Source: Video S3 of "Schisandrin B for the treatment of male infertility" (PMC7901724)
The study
The authors test schisandrin B, a compound from the traditional prescription Wuzi Yanzong-Pill, in Balb/c male mice with oligoasthenospermia (a model of low sperm number and poor sperm motility). They examine testis tissue, sperm, fertility and testicular gene expression.

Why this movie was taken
Videos S1-S5 are the dynamic recordings behind the sperm number images. Samples from the cauda epididymidis were filmed with a Suiplus automatic semen analysis system. The five groups are listed as normal mice, untreated model mice, and model mice given testosterone propionate, Wuzi Yanzong-Pill or schisandrin B. The video has no caption or group label; if the videos follow that order, this is the testosterone propionate group (0.2 mg/kg intraperitoneally, twice a week for 2 weeks), but this is not certain. Single panel, bright sperm on a dark background; no fluorescent marker is mentioned. Frame interval, duration and scale are not given.

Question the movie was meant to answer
How many sperm are in the field in this group, and how do they move?

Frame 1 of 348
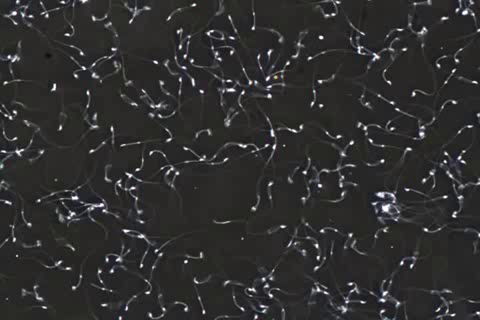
These are mouse sperm released from the cauda epididymidis, where mature sperm are stored nearly motionless. Each cell has a compact head carrying condensed DNA, a midpiece wrapped in mitochondria and a long flagellum. Dynein motors slide the axoneme's microtubules to bend the flagellum, powered by ATP from glycolysis and mitochondria. In other work, dilution into bicarbonate- and calcium-containing medium raises cAMP through soluble adenylyl cyclase and switches on vigorous beating. The sample therefore reads out two things: sperm number, reflecting testicular output and epididymal storage, and motility, reflecting flagellar assembly, maturation and energy supply. If this is the testosterone propionate group, the question is whether androgen, which acts through Sertoli cells and the epididymal epithelium, restores either one.

Sperm are plentiful here, probably a couple of hundred, with many overlapping. Most heads still carry a tail, and flagella range from nearly straight to C- or S-curved, with a few sharply folded. Such curves could be phases of a beat or fixed bends in immotile cells, so one frame cannot establish motility. Some sperm gather in tangles, including a dense clump that may be agglutinated cells or sperm caught on debris or a round cell; crowding there makes counts less certain.

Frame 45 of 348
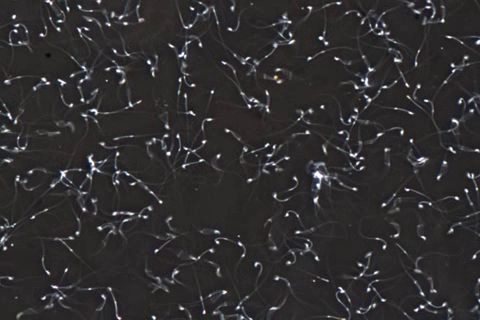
Most of these sperm are actively swimming, so their axonemes are assembled well enough to bend and are supplied with ATP. Heads and tails have rearranged almost everywhere, in many directions, while small specks stay in place. That argues against a shift of the field or simple common drift. Many midpieces are smeared into fans, as expected when dynein-driven bends sweep faster than the exposure. The curved tails left ambiguous in the first note are therefore largely beat phases. A minority hold nearly the same position and shape, and are probably immotile or stuck to the glass.

The dense clump parts into two within about the first 20 frames. A smaller knot with a bright core and a fanned flagellum peels off and heads toward the nearer side edge, while the larger part travels almost five midpiece lengths toward the middle of the field, opening into a star and then lengthening. Neither is anchored, and their opposite courses fit flagella pulling each as its own raft. The two were therefore only loosely stuck, or just touching. This favours agglutinated live sperm, though a core of debris remains possible. Density looks similar, but without a time or length scale, absolute speed cannot be given.

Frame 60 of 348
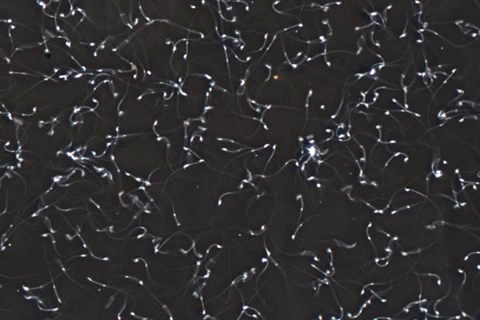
Motility is sustained: most free sperm have again changed position and bend shape, while the small specks stay put and density looks similar, so their dyneins are still cycling on available ATP. Being bound does not stop sperm from travelling. The large clump covers nearly two midpiece lengths in these 15 frames, at least its earlier pace and comparable with the quicker free sperm, and its course bends from sideways toward straight up the field. Its projecting flagella meanwhile splay into a star, gather into a tuft and spread again. Part of their thrust may cancel, but enough adds up to drive the group. A smaller group near the opposite side edges away from the centre, and the knot that peeled off the clump heads off in a third direction with its flagellum fanned. These differing paths argue against bulk flow and fit self-propulsion. The clump's lengthening in the last note was a passing shape, not the start of further dispersal.

A few sperm hold both place and outline throughout, including one beyond the clump, and are probably immotile or stuck; stillness alone cannot show they are dead.

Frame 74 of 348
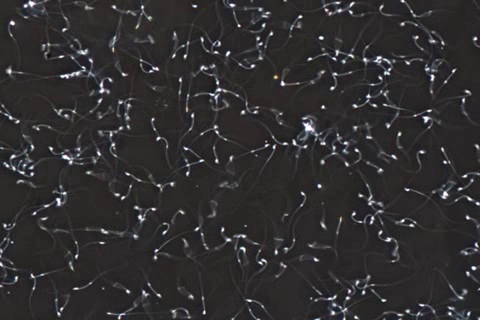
The free sperm keep swimming at similar density, so their flagella are still supplied with ATP; the new information comes from the bound cells. The large clump keeps moving steadily one way, away from the midline of the field, as its projecting flagella splay, gather and finally curl over its leading side. Thrust within it is therefore not fully cancelled: the flagella probably beat out of step but point unevenly, leaving a net push.

The looser group beside it shifts the opposite way and spreads into separate heads alongside the clump. Neighbours moving in opposite directions fit self-propulsion better than fluid drift. Its spreading suggests that some sperm there were only crossing paths rather than glued together, though attachment cannot be settled in such overlap.

Several sperm, including the one beyond the clump, still keep their place and outline. This persistent minority is probably immotile or adhering along the whole cell. The knot near the side edge, by contrast, still fans a flagellum and travels about as fast as the large clump, in nearly the opposite direction, so a small bound group also propels itself.

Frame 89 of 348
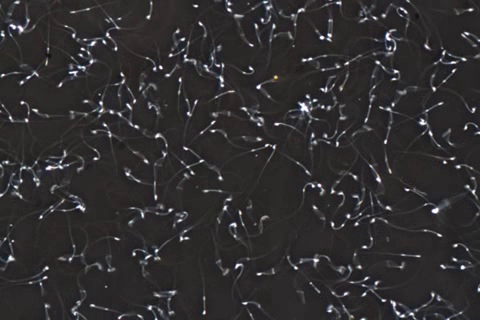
The separate sperm keep swimming, while this interval helps sort true attachments from chance crossings. The loose group beside the large clump has largely broken up, its members now swimming apart. That strengthens the view that most of those cells were only passing one another. The clump itself stays whole and keeps travelling in its earlier direction as its outline opens again into a star. Bound flagella can therefore sustain net thrust, although debris at the core is still possible.

The knot nearer the side edge moves the opposite way, with its bright core leading and a smeared flagellar fan trailing. This fits propulsion by beating tails rather than a shared current. Another small cluster stays nearly in place while a straight midpiece slowly tilts beside it, probably pushed by neighbours or pivoting on a partial attachment.

Several sperm nearby remain unchanged in place and outline, including a straight one next to this cluster. The population is mixed: many motile cells and an inactive or stuck minority.

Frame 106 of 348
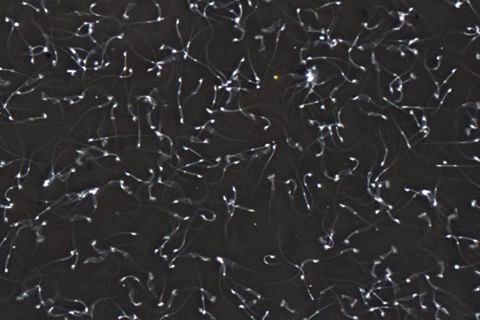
The free sperm keep swimming at about the same density, while the large clump shows more clearly how a bound group can move. It continues in its earlier direction with its bright core leading and long flagella streaming behind for much of the interval, before they splay sideways again. Mostly rear-facing flagella would give a net push, probably from heads stuck together.

The knot near the side edge first lingers, then turns back toward an immobile sperm while its fan changes shape. Its earlier opposing course therefore did not last. Since the clump and knot now share part of their direction, some slow drift cannot be excluded, although free sperm still disperse in many ways.

Between these groups, curled sperm briefly gather and then thin out, which fits crossing paths rather than firm agglutination. One sperm near the edge keeps its head almost fixed for much of the interval while its midpiece swings, so it is probably tethered but still beating. The same straight, inactive minority remains.

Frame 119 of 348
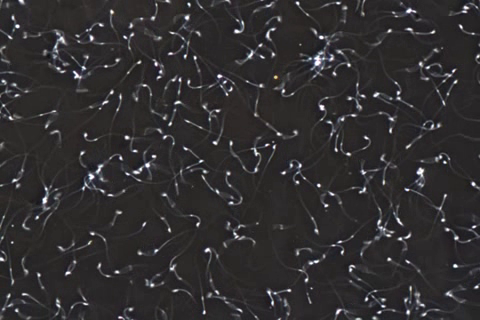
The free sperm keep swimming at similar density, and the large clump holds its pace even as its tails spread. It starts to veer toward the nearer side edge and covers more than a midpiece length in 13 frames, only slightly slower than before, although its streaming flagella open into a star. A star outline alone therefore does not mean that thrust cancels. Across the field, a looser group gathers into a star and creeps up the field too, while the cluster beside it moves in the opposite direction, which weakens the shared drift I left open earlier.

The knot near the side edge turns upright, core leading and fan trailing, beside the immobile sperm it had approached; it may be pivoting on a partial attachment.

Near that edge, one sperm lies dead straight for a few frames against a small round body that never moves. It was bending before and bends again afterwards with its head hardly displaced, so it is beating while held or obstructed there, and a straight outline alone does not mark an inactive cell. Others, including one near the centre, still hold place and shape.

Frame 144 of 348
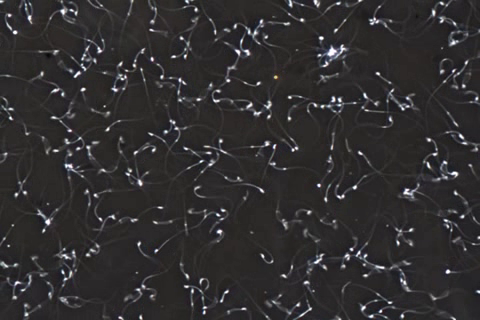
The free sperm keep swimming at similar density, while the large clump slows and turns. Over these 25 frames it covers little more than a midpiece length, less than half its earlier pace, and its course swings from up the field to sideways as it draws in from a star to a compact mass. Its flagella probably cancel more of one another's push while an uneven remainder turns the group. In deer mice, another rodent, star-shaped sperm aggregates are slow because their members push against one another (PMC4123693). Across the field, the looser star thins to a small core with few flagella and slips one way as its neighbour moves steadily the other, suggesting that some members were never firmly bound.

The knot near the side edge does not stay beside the immobile sperm: it travels away toward the edge, core leading and fan trailing for most of the interval. That weakens my earlier idea that it was pivoting on an attachment there. Late on, other sperm crowd around that same immobile sperm's head and form a bright cluster, which may be new sticking or simple crossing. Several stationary heads elsewhere stay put, so the inactive minority persists.

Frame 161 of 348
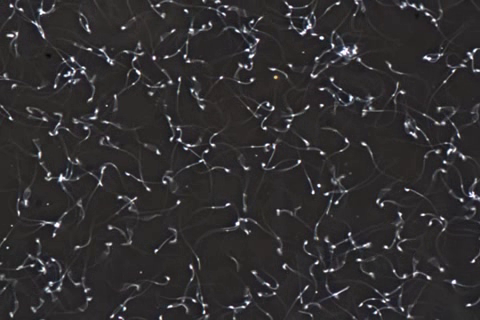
The free sperm keep swimming at similar density, and the bound cells again show that only some contacts last. The large clump stays whole and creeps on, still slow and now heading sideways across the field, while its compact mass reopens and a looped pair of flagella, with a head at the outer end, spreads behind it. The contraction in the last note was therefore a passing arrangement of its tails. One free sperm swims head first up to the clump's edge, but whether it sticks cannot yet be seen.

Below the clump, a compact bright group opens early and its heads move apart, so most were probably crossing rather than glued together. Nearer the side edge, other heads converge into a small star that then travels together; this may be new agglutination, though overlap could mimic it.

A straight sperm between these groups barely shifts as neighbours swim across it, so the inactive or stuck minority persists within a population that is still mostly motile.

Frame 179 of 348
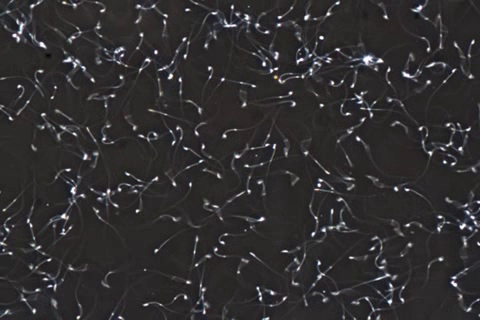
The free sperm keep swimming at similar density, and the large clump adds some support for a link between tail arrangement and thrust. It stays whole and speeds up again, covering about one and a half midpiece lengths with its bright core leading and long flagella drawn out behind by the end, so more of their beats probably push the same way. Its course keeps bending the same way round, now slightly downward. Neighbours crossing behind it make it hard to tell which tails are attached.

The bright heads between the clump and the side edge open into a ring and then separate, so most were passing one another. At the edge itself, a denser group persists and spreads into a larger star, making a second agglutinate plausible, though part may lie outside the field.

Below the clump, one sperm's head barely creeps while its midpiece bends, probably a tethered or weakly beating cell. The straight sperm nearby stays put as moving heads gather round it into a small star. Fixed cells may act as obstacles or sticking points, but lasting attachment is not yet shown.

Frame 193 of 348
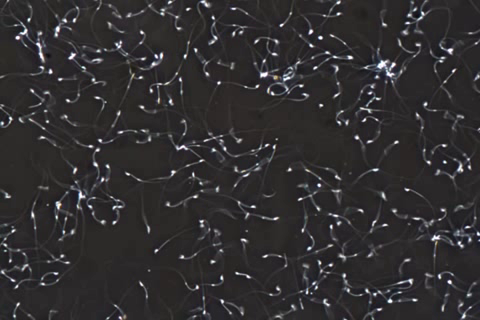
The free sperm keep swimming at similar density, while the large clump changes its tails more than its pace. It stays whole and moves on along its bending course, covering about one midpiece length. The flagella that streamed behind it splay out to the sides and then all round, yet it slows by only about a tenth. Any loss of thrust from spreading is therefore small here, and tail outline by itself predicts headway poorly.

Next to it, several sperm converge on a speck that has stayed fixed, and their midpieces bend into loops, one seemingly closed. The speck may be a sticky particle or merely an obstacle, and overlapping cells could mimic a loop. Below the clump, another ring of heads forms and opens again, as passing cells would.

Across the field, a star keeps its core and inches along as fanned flagella bend beside it, which fits true attachment. The edge group loosens into a row, making it less convincing as a second agglutinate. A few sperm near the centre still hold place and shape, so the inactive or stuck minority persists.

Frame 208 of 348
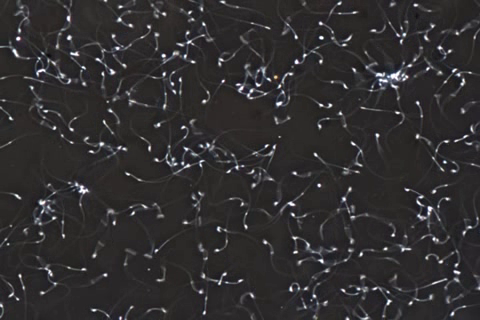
The free sperm keep swimming at similar density, while the large clump shows that its attachments can be rearranged without coming apart. Its heads briefly close into a compact ring, then spread sideways into a broad row with flagella splayed around it. It still advances about one midpiece length and turns further downward, so spreading does not halt it. A ring of heads could equally form around a hidden core, so debris is not excluded.

Beside it, the looped sperm gradually shift off the fixed speck, which stays where it was, and one swims clear. That weakens the idea that the speck was holding them; contact between the cells themselves now seems likelier. By the end two compact loops stand out, each with a bright, rounded leading end and thin tails trailing, one of them moving away from the speck.

Across the field, the star sheds its outer looped cells but keeps a small bright core almost in place, so only a few members are probably firmly bound. Straight sperm near the centre hold place and shape as neighbours pass, so the inactive or stuck minority persists.

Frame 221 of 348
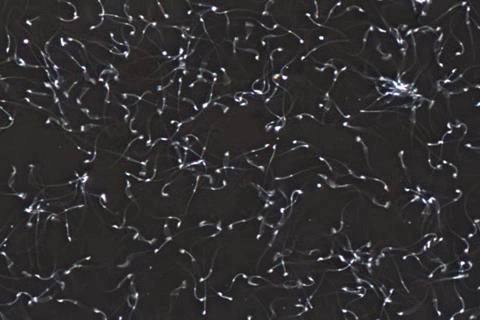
The free sperm keep swimming at similar density, and their speeds differ widely. In the open area below the large clump, several advance head first with gently bent tails trailing, one moving clearly farther than its neighbours. Another barely shifts its head while its midpiece swings and straightens, so it is probably weakly beating or tethered. Such differences may reflect ATP supply or contact with the glass, which the frames cannot separate.

The large clump's broad row of heads draws back into a denser core, and its flagella open into a fan mostly on one side. It creeps toward the other side, again fitting net thrust from uneven tail arrangement. A straight sperm just below it holds place and shape; a cell stuck to the glass cannot test for flow, but free sperm all round still head in every direction.

Nearer the centre, the two loops by the fixed speck stay closed. One barely moves while the other travels steadily away with its rounded end leading, so these are probably folded sperm or firmly joined pairs rather than chance overlaps.

Farther below, heads converge into a loose star, which may be crossing cells or new sticking. Across the field, the small bright core stays nearly in place, and straight sperm near the centre remain still, so the inactive or stuck minority persists.

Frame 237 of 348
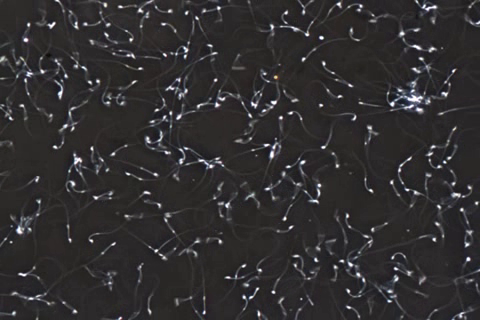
The free sperm keep swimming at similar density, and one below the large clump shows directional control: it advances head first but curves through a turn, its tail sweeping round behind it. In other work such turns come from asymmetric flagellar bending (PMC7136151), though contact with the glass or neighbours could also steer it.

The clump condenses its heads at the leading side while many tails spread above and behind, and it keeps creeping away, which fits tail arrangement setting net thrust. The straight sperm just beside it barely shifts, while free sperm scatter in all directions, so a shared current is unlikely to be carrying the clump.

The star below the clump opens into a scattered arc of separate swimmers, so it was mostly cells crossing. Across the field, the small core edges one way and loosens, while its neighbour tightens and heads toward the side edge; the latter looks more like true attachment. Near the centre both loops keep their shape, the farther one still travelling with its round end leading.

Above the clump's level, a gently curved sperm holds both place and bend throughout, so a curved tail is not always a beat phase. The inactive or stuck minority includes such cells.

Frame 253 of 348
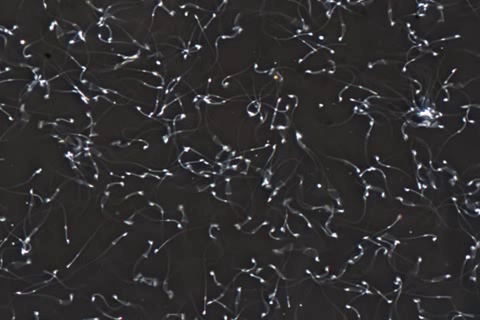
The free sperm keep swimming at similar density, and the open area below the large clump gives a clean view of progressive movement. One sperm there advances steadily head first while its path bends from downward to sideways, its gently curved tail trailing, until it meets several other heads. Another moves only slowly in much the same posture, so thrust or contact with the glass differs between neighbours.

The clump draws its heads into a tighter core and moves on, its flagella fanned behind it, again fitting net thrust from mostly rear-facing tails. A curved sperm farther below does not move and is probably stuck; the scattered headings of free sperm, rather than its stillness, make a current unlikely.

As sperm swim away, a bright head-sized body stays fixed with no visible tail, and a few similar ones lie elsewhere. They may be detached heads or round particles, so counting bright dots could overestimate intact sperm.

Near the centre, the closed loop that formed beside the fixed speck persists through the whole interval and shifts slowly downward, too durable for a chance crossing. It is probably a folded sperm or two cells stuck head to head. Loose rings of heads across the field look like crossings, though brief sticking remains possible.

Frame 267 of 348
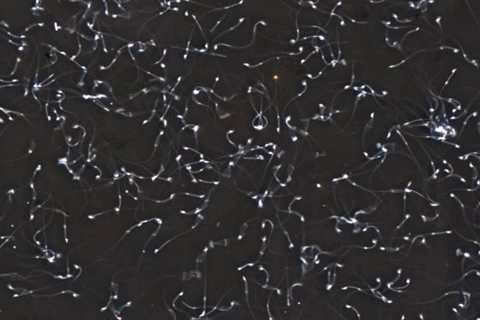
The free sperm keep swimming at similar density, and the looped midpiece near the centre now looks more like one bent sperm, or a stably bound pair, than a chance crossing. The loop persists throughout and creeps as a unit, round end leading and tail strands trailing. In other work mouse sperm fold into hairpins where the midpiece gives way to the principal piece, for example after osmotic stress; that cause would be a guess here.

The large clump keeps its course with its bright core leading and tails fanned behind. One sperm at its rear holds its head nearly in place as the core moves off, so the link between them stretches; it may be pulling free or merely overlapping.

Below, several heads gather into a star that lasts for the second half of the interval, making brief sticking plausible. Nearby, a sperm inches forward as its curved tail straightens, while a curved one does not move, so the mixture of motile and inactive or stuck cells persists.

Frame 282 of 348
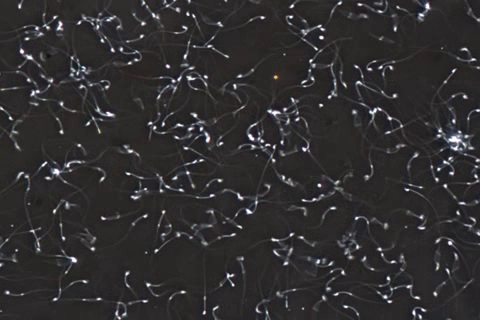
The free sperm keep swimming at similar density, and the bound groups separate further into lasting attachments and chance crossings. The large clump stays whole and creeps on in its earlier direction; its flagella, fanned behind at first, splay into a star by the end. Sperm behind it disperse, so the stretched link in the last note was probably overlap or a contact since broken.

The star below the clump shifts its heads from row to cluster to loose ring yet travels downward as a group, which makes sticking likelier than before. Across the field, a small bright core barely creeps as tails spread round it, again fitting attachment. Nearer the clump, two crossed sperm separate: one slowly advances head first while the other, with a curved tail, stays put.

The looped sperm slows as other heads crowd beside it, but its loop stays closed, which strengthens the case for a fixed fold or a stable join. Straight sperm beyond the clump and near the lower edge remain still, so the inactive or stuck minority persists.

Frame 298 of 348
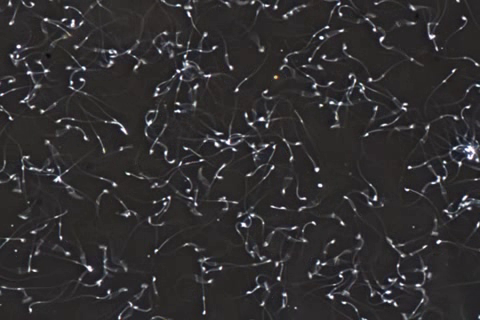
The free sperm keep swimming at similar density, and those below the large clump again differ in drive. One advances slowly head first with its bent tail trailing, reaches another sperm, overlaps it and keeps creeping; a curved neighbour holds place and shape even as another sperm crosses over it, so contact need not dislodge an inactive or stuck cell. The tailless round body also stays put.

The clump remains whole and edges further along its course with its bright core leading, while flagella spread behind and above it, one side arching into a loop. Just below it, several heads gather and stay together for the later frames, which makes brief sticking plausible.

The travelling star loosens among other swimmers, weakening the case I made for firm sticking there. Across the field, the small core barely moves, while nearer the centre a ring of heads forms with tails radiating outward; that could be agglutination or overlap. The looped sperm turns from downward to sideways and its loop narrows into a long ellipse, still closed and still leading with its bright end as it slides in among other cells. A shape that survives turning and crowding looks structural.

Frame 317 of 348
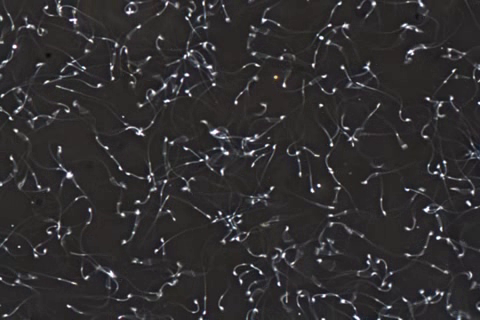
The large clump is now carrying itself out of the field. Its bright core leads across the boundary during this interval, leaving only trailing flagella visible, while neighbouring sperm disperse in several directions. This fits continued net thrust from bound flagella, but what holds the core together stays unresolved. Counts from here on miss those cells, without any biological loss.

Free sperm keep swimming at similar density, so their beating is sustained. Near the centre, crossing heads draw into a dense row over the looped sperm and then loosen, and a bright looped core emerges at the same place. It is most likely the same unit, though it could not be followed singly at the densest moment, so passing cells neither opened it nor stayed attached in numbers. Below it, the ring of heads gives way to a compact star that persists in the later frames, so brief sticking is plausible there. The small core across the field inches along while the sperm around it rearrange, again fitting a few bound members.

Beyond the centre, two nearby sperm advance slowly head first. A straight sperm near the departing clump and another near the lower edge stay put, as does the tailless body: the inactive or stuck minority persists.

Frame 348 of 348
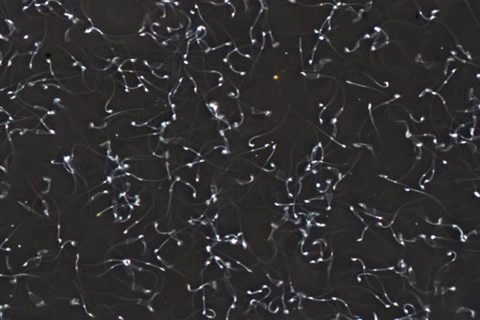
The free sperm are still swimming at similar density when the recording ends, so their dyneins have been beating on available ATP throughout. The compact star that I suggested might be sticking opens and scatters within this interval, so its contacts were brief or only crossings. Heads then gather a little below it, tighten into a cluster and spread again. Others crowd round the fixed tailless body and, on the opposite side, form a looped group that lasts for the later frames; attachment remains possible there. More convincingly bound are small bright cores that stay compact and creep while their flagella rearrange. One, most likely the looped unit that came out of the crowd near the centre, now turns up the field with its bright end leading and its loop still closed.

Two straight sperm nearby hold their places as swimmers pass, so the inactive or stuck minority persists. Overall, the sample is abundant, with somewhat over two hundred heads in the field at a time, and mostly motile: about fifteen sperm, roughly one in fifteen, have not left their places since the start. Whether that reflects androgen rescue needs the group label, the other groups and calibrated speeds.

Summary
These cauda epididymal sperm swim as dynein motors bend the flagellum, powered by ATP. Frame intervals are unknown, so times are frame numbers. Frame 1 shows plentiful sperm, most with tails, but not whether they move. By frame 45 most had changed place and beat shape while specks stayed put, and swimming continued at similar density and pace to frame 348, with headings in every direction. Speeds differed between neighbours, and one sperm steered through a turn (221-237). A minority stayed fixed throughout.

Crowding produced many transient stars and rings that usually opened again as sperm passed, whereas a few small cores held together. The dense clump of frame 1 split by about frame 20: a small knot went its own way, and the larger part travelled as a unit along a broad arc until its core left the field around frame 305. It was fastest at 45-60, as fast as the quicker free sperm, and slowest at 119-161, less than half that pace, while it turned. Tail arrangement fits some of these changes (slow and compact at 144, faster with tails behind by 179) but not all: it held its pace when its tails opened into a star (106-119) and barely slowed when they splayed again (179-193).

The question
The movie answers the question partly. Roughly 200-250 bright heads occupy the field at any moment, steady over time; overlap, clumps, cells crossing the borders and a few fixed tailless bodies prevent an exact count. Most sperm swim actively, many progressively, in varied directions; frames 1-45 establish this and frames 221-253 show individual forward paths. About fifteen sperm, roughly one in fifteen, keep the same place from frame 1 to 348, and a few others beat weakly or while tethered. Absolute velocity and a percentage of progressive sperm cannot be given without time, scale and complete tracking. Among the companion recordings, apparently made with the same camera, V1 and V5 are also crowded while V2 and V4 hold several-fold fewer sperm. If the listed order holds, V2 is the untreated model and this field is far denser. That would fit a higher count with testosterone propionate, but the group label is unconfirmed and one field per group cannot show a treatment effect.

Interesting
First, the large clump propelled itself along an arc. Bound flagella may yield net thrust and torque when unevenly arranged. In deer mice, asymmetric sperm groups travel fast and star-shaped ones slowly because their members push against each other (PMC4123693); here the match is only partial. I am fairly confident of self-propulsion, less so of what binds the core or sets its speed. High-speed tracking of tail orientation, plus DNA and membrane-integrity dyes, could test this and reveal any debris or round cells.

Second, several sperm kept place and outline from frame 1 to 348, some gently curved, while others swung a midpiece around a nearly fixed head. This suggests separate inactive and tethered classes. Their stillness is clear, its cause is not. Viability staining, non-stick chambers and ATP or cAMP stimulation could separate death, adhesion and low energy.

Third, a closed loop near the centre appeared by about frame 206 beside a fixed speck and most likely lasted to frame 348, swimming down, sideways and then up with its bright rounded end leading. A second, similar loop travelled beside it for at least thirty frames. Each may be a folded flagellum, as in mice with defective epididymal maturation whose sperm form hairpins (PMC10875271) or after osmotic stress, or two sperm joined by their heads. That the main loop is a lasting unit is fairly certain; its structure is not. Higher magnification, membrane labelling and varied osmolality would help.

